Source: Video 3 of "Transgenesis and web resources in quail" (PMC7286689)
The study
The authors make transgenic Japanese quail by transfecting plasmids into primordial germ cells circulating in the embryo's blood, and present the resulting fluorescent reporter lines along with a community website.

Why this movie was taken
It is an example of use of the TgT2(CAG:Kaede) line, in which a ubiquitous promoter drives cytoplasmic Kaede. Kaede is green until UV light irreversibly converts it to red. In a live E2.5 embryo (the main text says E2), a region of interest covering half of the neural tube, over a limited length, was exposed to UV. Green is unconverted Kaede; red is converted Kaede, so the red block marks the exposed part of the neural tube. Single panel, Leica SP8 upright confocal, embryo kept at 38°C. One image every 15 min for 7 h. The printed clock runs from 0:00:00 to 0:00:27 and seems to count images rather than real time. The scale bar is labelled 100 µm, but its calibration looks doubtful. The embryo's orientation is not stated.

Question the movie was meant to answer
Can cells marked by photoconversion be followed in the living embryo, and what do they do over the following hours?

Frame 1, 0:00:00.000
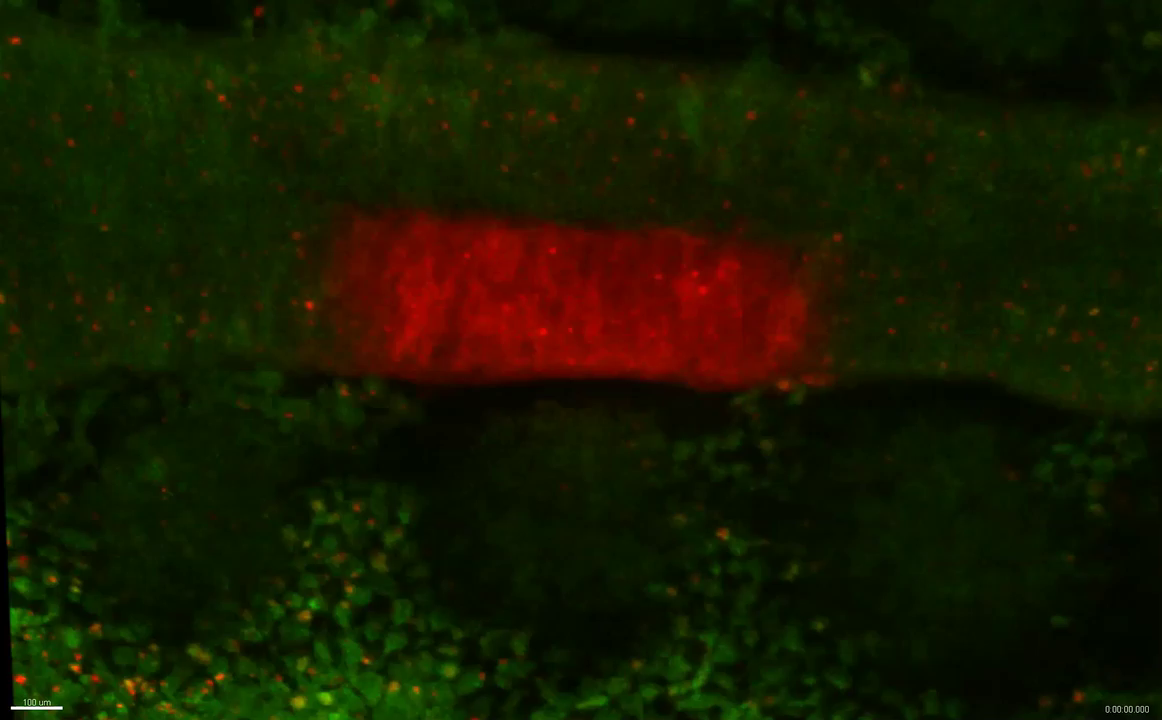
The neural tube runs along this quail embryo as an epithelial cylinder, flanked by rounded dim areas that are probably somites, with many small cells between and beyond them. In avian embryos at this stage, the tube wall is a pseudostratified epithelium: elongated progenitors span from the central lumen to the outer basal surface, moving their nuclei as they cycle. Known from other work, neural crest cells detach from the dorsal tube, become mesenchymal and migrate out, in the trunk ventrally through the anterior half of each somite (PMC4233049).

Every cell should carry Kaede, but UV has irreversibly converted it in one half of the tube over a short length. Converted protein stays with a cell and its daughters, diluting as they grow and divide while new unconverted Kaede accumulates, so the experiment asks whether marked cells stay, mix along the tube, cross the midline or leave.

For now, the marked population is a coherent block ending sharply near the midline and at the tube's outer edge; faint transverse streaks within it fit elongated neuroepithelial cells. No obvious stream of marked cells extends toward the somites. Scattered specks of converted-channel signal already lie outside the block, perhaps debris, autofluorescence or aggregates, which Kaede forms in some cultured cells (PMC2872819), so isolated spots alone cannot prove emigration.

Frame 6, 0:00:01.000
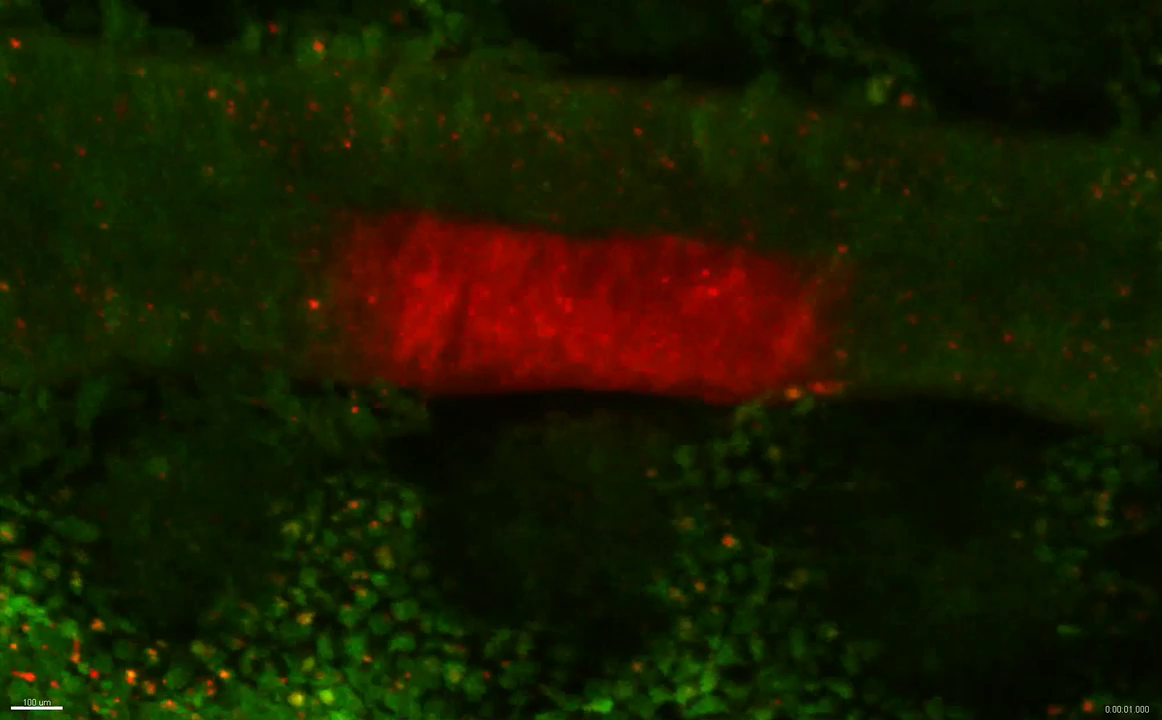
Over about 15 real minutes, the marked neuroepithelial cells hold together as a sheet. Their block moves slightly with the rest of the tube and the neighbouring tissue, so this is whole-embryo drift or growth rather than migration. The borders near the midline and at the outer basal surface stay sharp, as expected if junctions and basal attachments hold the progenitors in place. Converted Kaede has not visibly spread into the opposite half, though one interval is too short to rule out slow mixing.

Inside the block, the fine transverse texture changes and a narrow dark streak becomes clearer, while a few bright specks near one end stay in roughly the same places. Nuclear movements and cell-shape changes could cause this within minutes, but a small focus shift could too. Outside the tube, the small cells between the probable somites largely keep their arrangement, typically shifting by only about a fifth of a cell diameter relative to the tissue, so they show no clear migration of their own. The few marked spots at the block's outer corner were already there, so they do not show emigration.

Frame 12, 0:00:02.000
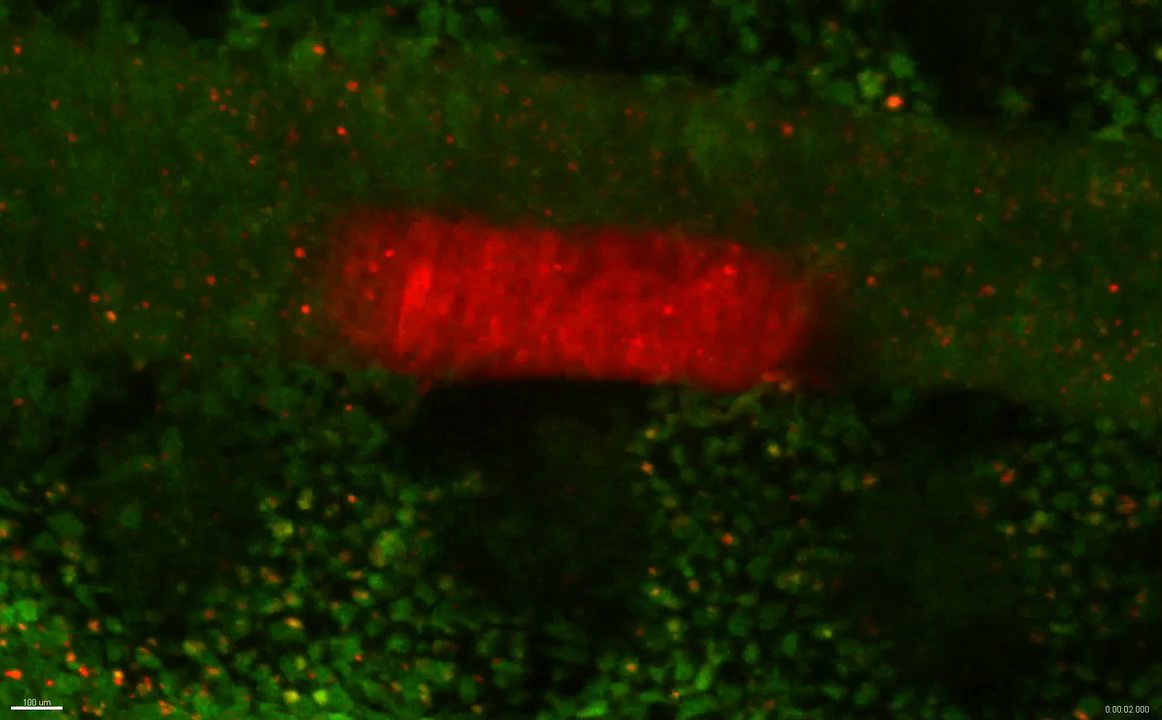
The marked neuroepithelial cells still form one coherent sheet about 30 real minutes into the series, with no visible stream leaving it or crossing into the opposite half. The block looks somewhat brighter, but converted Kaede cannot increase without more UV, and the unexposed half brightens too, so this more likely reflects a new optical plane through the wall. The earlier dark streak is gone and a bright transverse one lies nearby, which fits elongated progenitors, or a fold between them, cut at a different depth.

Many more small cells have appeared on both flanks of the tube. Those already visible between the somites mostly keep their neighbours, so the mass appearance is refocusing rather than an influx of migrating cells. They carry mainly unconverted Kaede, so the marked patch is not their obvious source. Their similar size, fairly even spacing and steady arrangement, and the way they merge laterally into a nearly continuous layer, would suit surface ectoderm dipping into the furrows between somites if the view is dorsal. Packed mesenchyme is the alternative, and the movie has no marker to decide.

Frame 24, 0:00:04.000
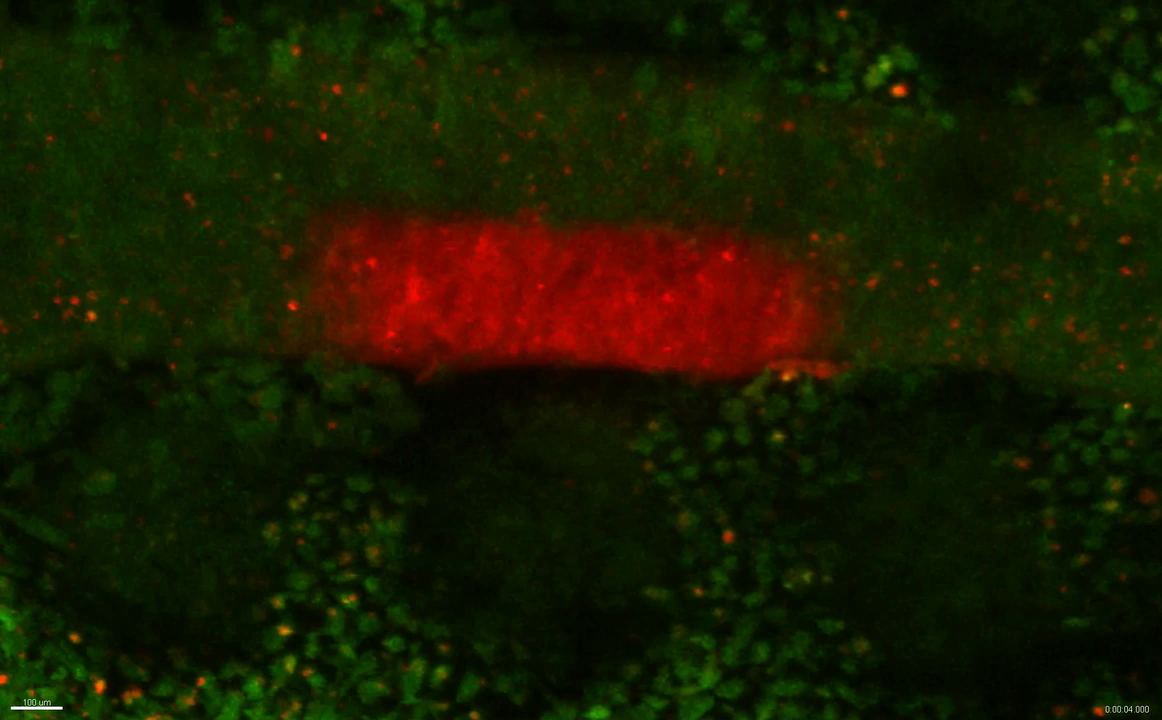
The marked progenitors still behave as one epithelial patch about an hour into the series. Their inner and outer borders hold, apart from a slight roughness toward the midline too small to call crossing. The bright transverse streak has broken into patches, as cell-shape changes, nuclear movement or a focus shift could do. One end of the block dimmed and then recovered; converted Kaede cannot be lost and regained that way, so a shadow probably passed over it.

At the block's outer corner, a thin strip now lies flat along the tube's edge with both Kaede forms. It may be one or a few partly converted cells, perhaps early crest, spreading along the basal surface. However, specks were already there and the shadow lay nearby, so it may simply have been uncovered. It does not extend into the flanking tissue.

The dim areas now look more rounded, with loose cells bordering them, so they are probably the somites, lying partly out of focus.

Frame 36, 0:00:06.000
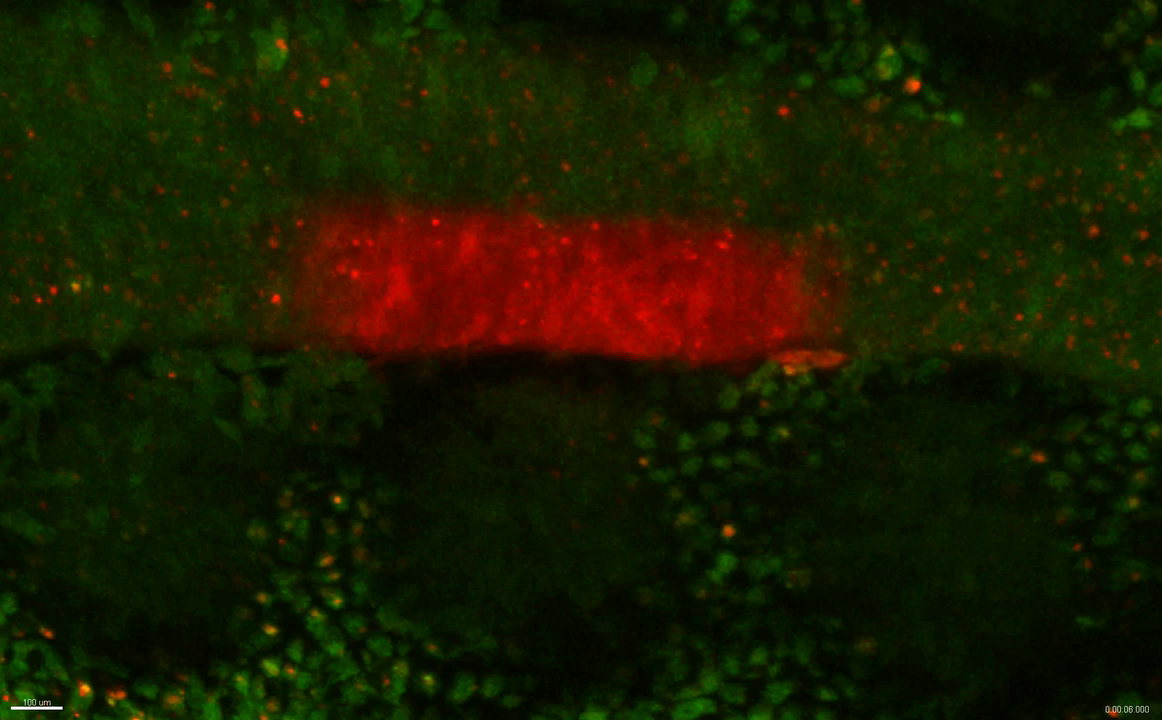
Over these 30 real minutes the marked neuroepithelial cells stay together as one patch, which lengthens slightly along the axis and narrows across it. Unmarked landmarks in the tube and flanking tissue also move apart lengthwise by a few per cent, nearly all in the second 15 minutes, so the whole region stretched rather than marked cells spreading among neighbours. Growth alone would probably be slower and steadier; tension or unbending of the embryo could do this, as could a change in tilt or focus.

The thin strip at the block's outer corner persists and now looks like one or two flattened, spindle-shaped cells carrying both Kaede forms. That weakens my idea of a passing uncovering effect. They move with the tube edge without entering the flanking tissue, so they could be partly converted crest or a neighbouring mesenchymal cell lying on the basal surface. Their origin was not seen, and the inner border still shows no crossing.

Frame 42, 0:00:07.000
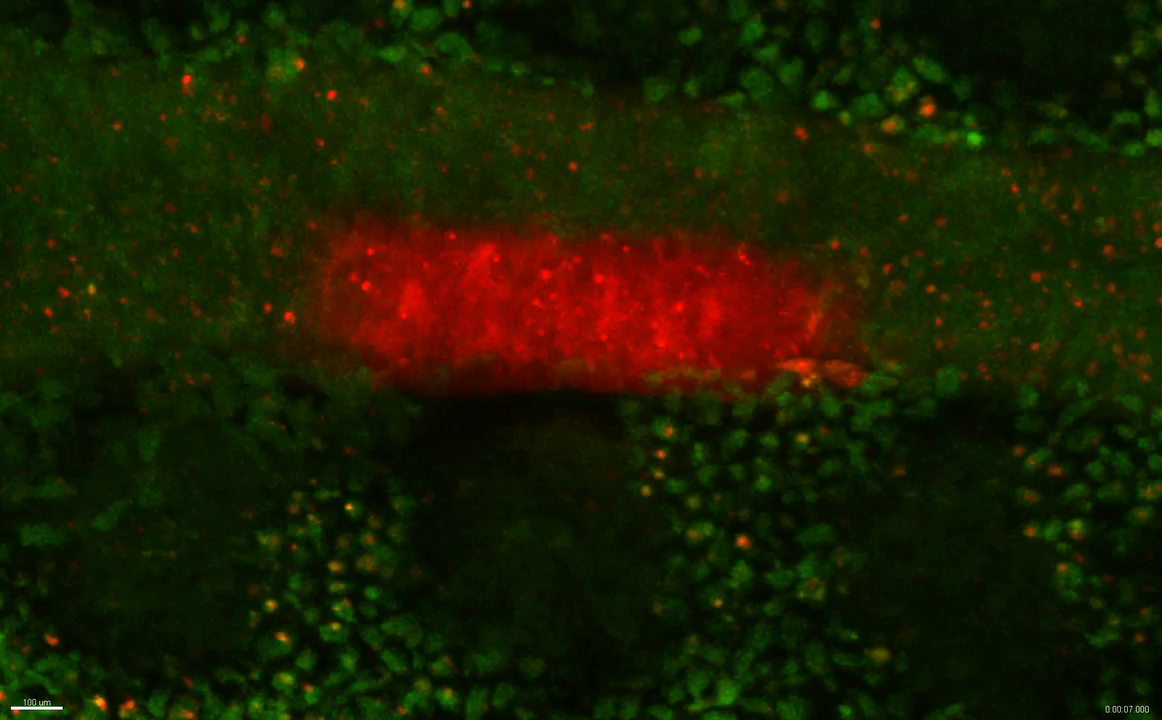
The marked progenitors remain one epithelial patch, but the section now seems to cut the tube at a different depth. The patch keeps its length yet widens by roughly a tenth, mostly by gaining a dim outer rim. Specks on opposite flanks do not move apart crosswise, so growth or spreading of the tissue is unlikely. This also makes the narrowing I described last time look more like a change in depth.

Small cells with mainly unconverted Kaede now line both edges of the tube, and some overlap the marked rim. Their appearance on both sides at once again suggests refocusing. Cells lying in the UV path should have converted, so those over the rim probably lay just outside it, or have shifted over the rim since exposure. They could be surface ectoderm curving over the tube, crest from unmarked levels or mesenchyme.

The corner strip resolves more clearly into two flattened cells carrying both Kaede forms, still hugging the tube. No marked stream enters the flanks or visibly crosses the midline.

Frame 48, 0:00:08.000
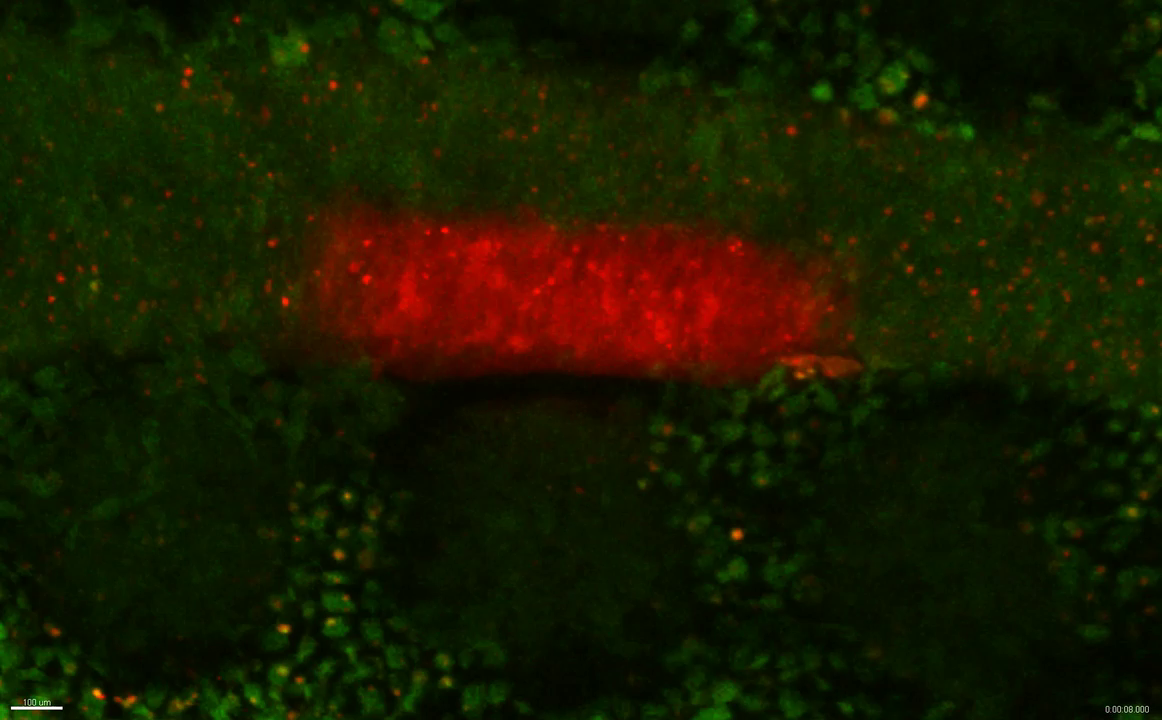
The marked neuroepithelial cells hold their place in the tube wall, with no visible exit into the flank or crossing of the midline over these 15 minutes. The whole region drifts sideways, and unmarked landmarks move together lengthwise by about 1%. This gives back only part of the earlier stretch: the tissue is still some 6-8% longer than at the start, so real axial growth is possible beneath the jitter from tilt, focus or tension.

Small cells with mainly unconverted Kaede fade on both flanks at once, and those overlapping the marked rim largely disappear. Cells probably did not all leave together, so the optical section has most likely shifted again. This leaves a clearer dark cleft between the tube and the rounded, probable somite beside it, probably matrix-filled space.

A faint converted signal lines the somite's tube-facing edge. It was weakly present before and shows no separate cells, so scattered light or stray UV conversion is likelier than emigration. The two flattened corner cells remain against the tube, now looking almost like one strip.

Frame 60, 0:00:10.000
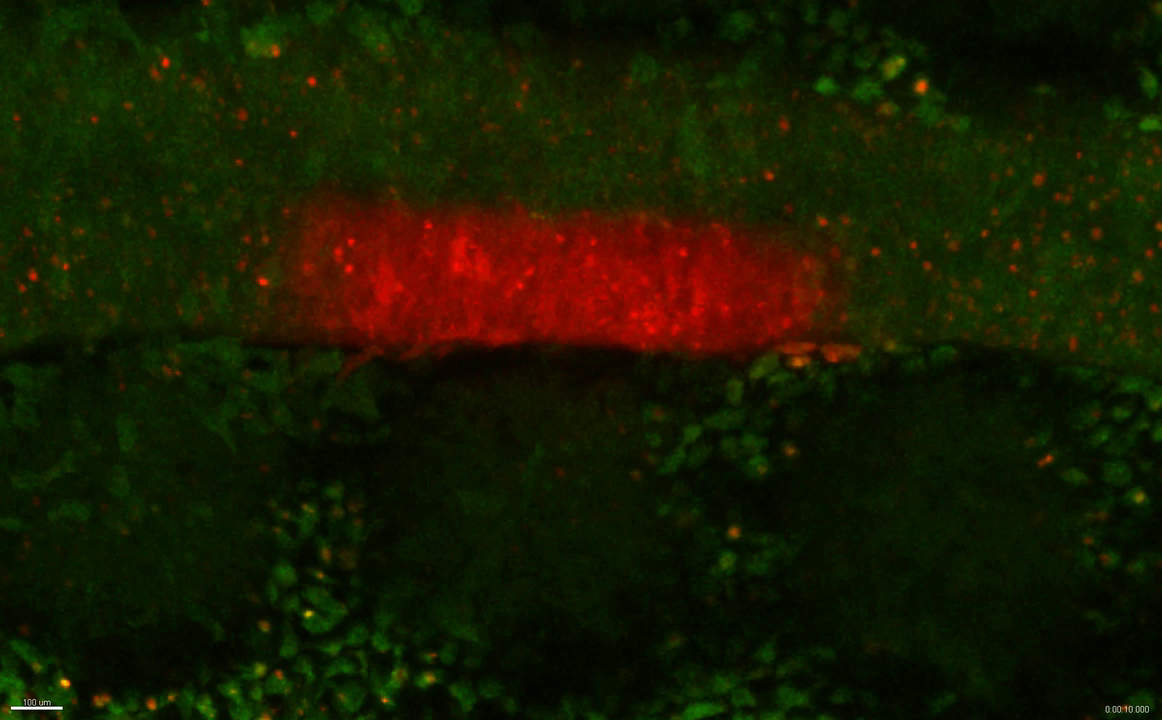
At least one marked cell now appears to reach beyond the neural tube, the best sign of emigration so far. At the block's outer corner, opposite the earlier two-form cells, a short spur becomes visible in the first 15 minutes. By the second it is a branched process touching unmarked loose cells, and thin converted strands lie along the basal surface beside it. They carry almost only converted Kaede, so they probably belong to cells from the block, perhaps crest cells delaminating and probing the matrix. Separation is not visible, so a neuroepithelial protrusion remains possible.

Refocusing may have helped reveal it: a faint nub was already there, and the block loses much of its dim outer rim. The spur lies near the gap between probable somites; in avian trunk, early crest can use such clefts.

The region again stretches slightly lengthwise, mostly in the second 15 minutes. The remaining marked progenitors stay coherent, with no visible midline crossing.

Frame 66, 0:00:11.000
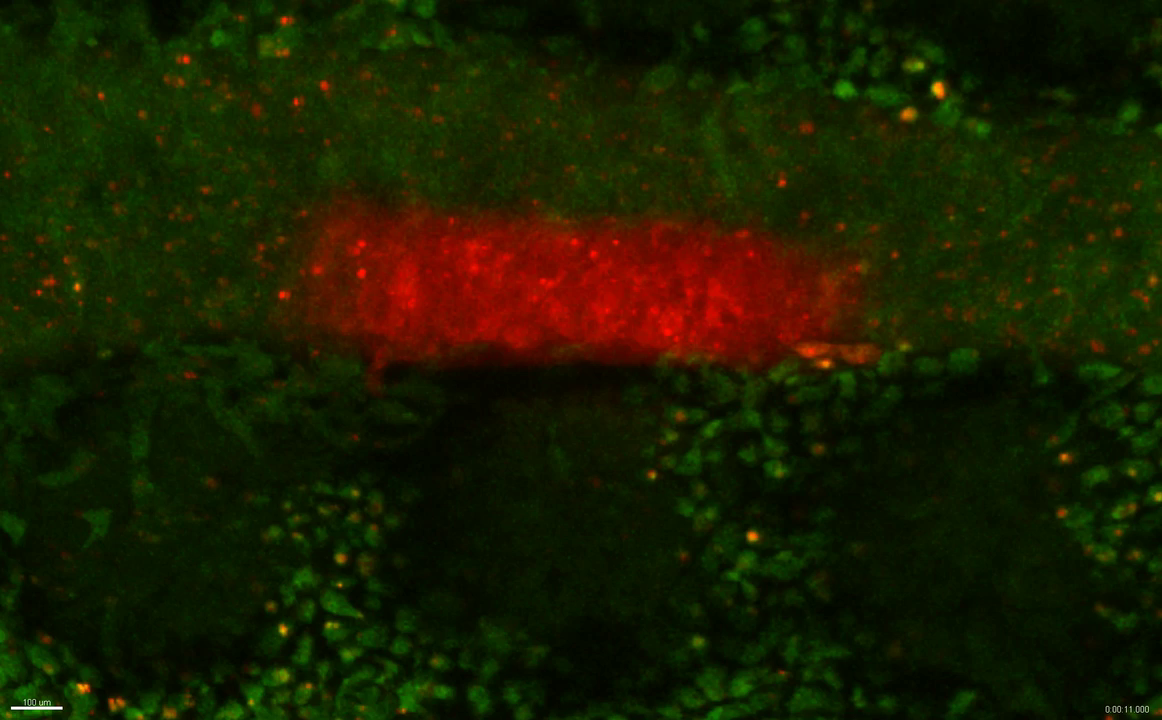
The marked cell at the block's outer corner still reaches beyond the neural tube, but it has advanced no further over these 15 minutes. Its branched process, which slanted along the tube edge, is now one shorter, blunter projection pointing straight into the flank. A delaminating crest cell or a neuroepithelial protrusion could withdraw one branch and extend another this quickly. It still joins the block, so emigration remains unproven.

A depth change complicates this: the block regains its dim outer rim, the thin converted strands beside the spur become hard to distinguish, and unmarked small cells sharpen on both flanks. Part of the spur may therefore have left the optical section. Several unmarked cells over the flank now show elongated or branched shapes, as expected of mesenchyme or migrating crest.

Inside the block, unconverted Kaede has been rising slowly, from about 19% of the opposite half's signal at the start to about 28% now. It rises through changes of focus, so the marked cells are probably making new protein, as living cells should. The two-form corner cells stay against the basal surface, and the marked progenitors keep their inner border, with no visible midline crossing.

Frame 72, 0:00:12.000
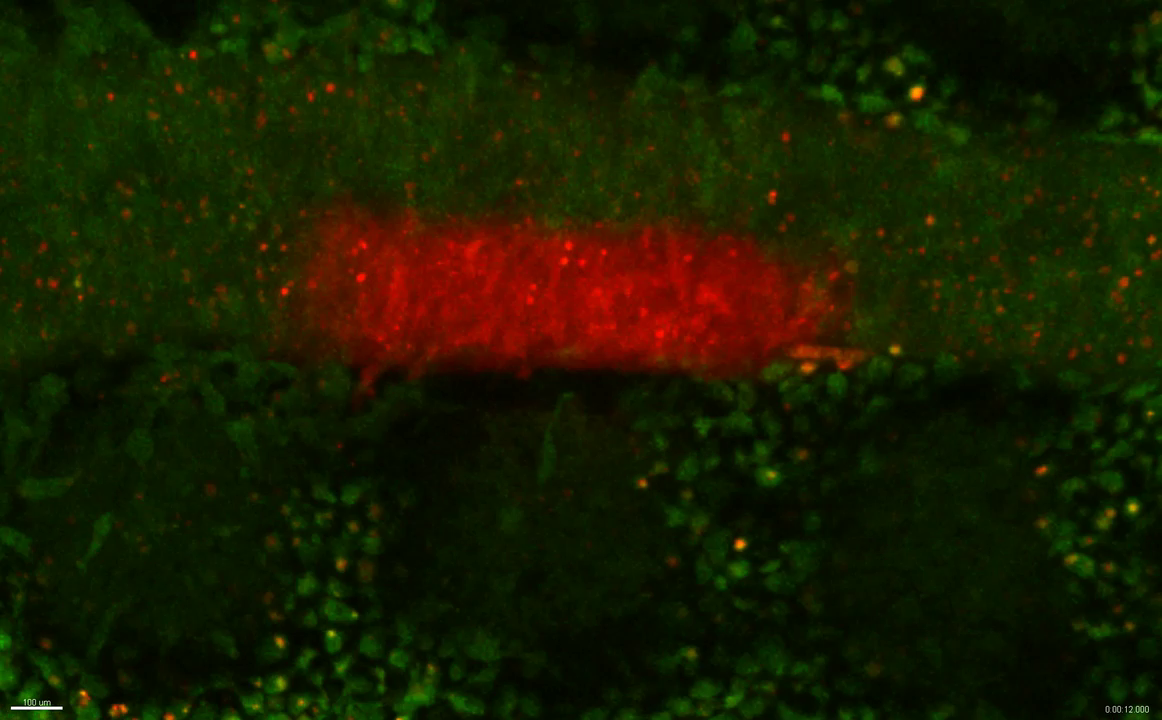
The marked cell at the block's outer corner is still probing the flank: its blunt projection has become a thin, slanting process reaching slightly farther from the tube. Reorienting like this within 15 minutes suggests active protrusion, as a delaminating crest cell would show, but it remains joined to the block. A second, much smaller converted nub now stands out midway along the basal edge, facing the probable somite. It could be another cell starting to protrude or a basal bulge newly in focus.

Over that somite, a faint unmarked cell sharpens into a long spindle aligned toward the tube. It carries unconverted Kaede, so it did not come from the marked block; it is probably crest or mesenchyme.

Inside the block, transverse streaks again fit elongated progenitors. Marked and unmarked landmarks draw together lengthwise by 2–3%, reversing the recent stretch, so the tissue as a whole moved or tilted. The two-form corner cells stay against the tube, and a faint wisp at the inner border is too small to call crossing.

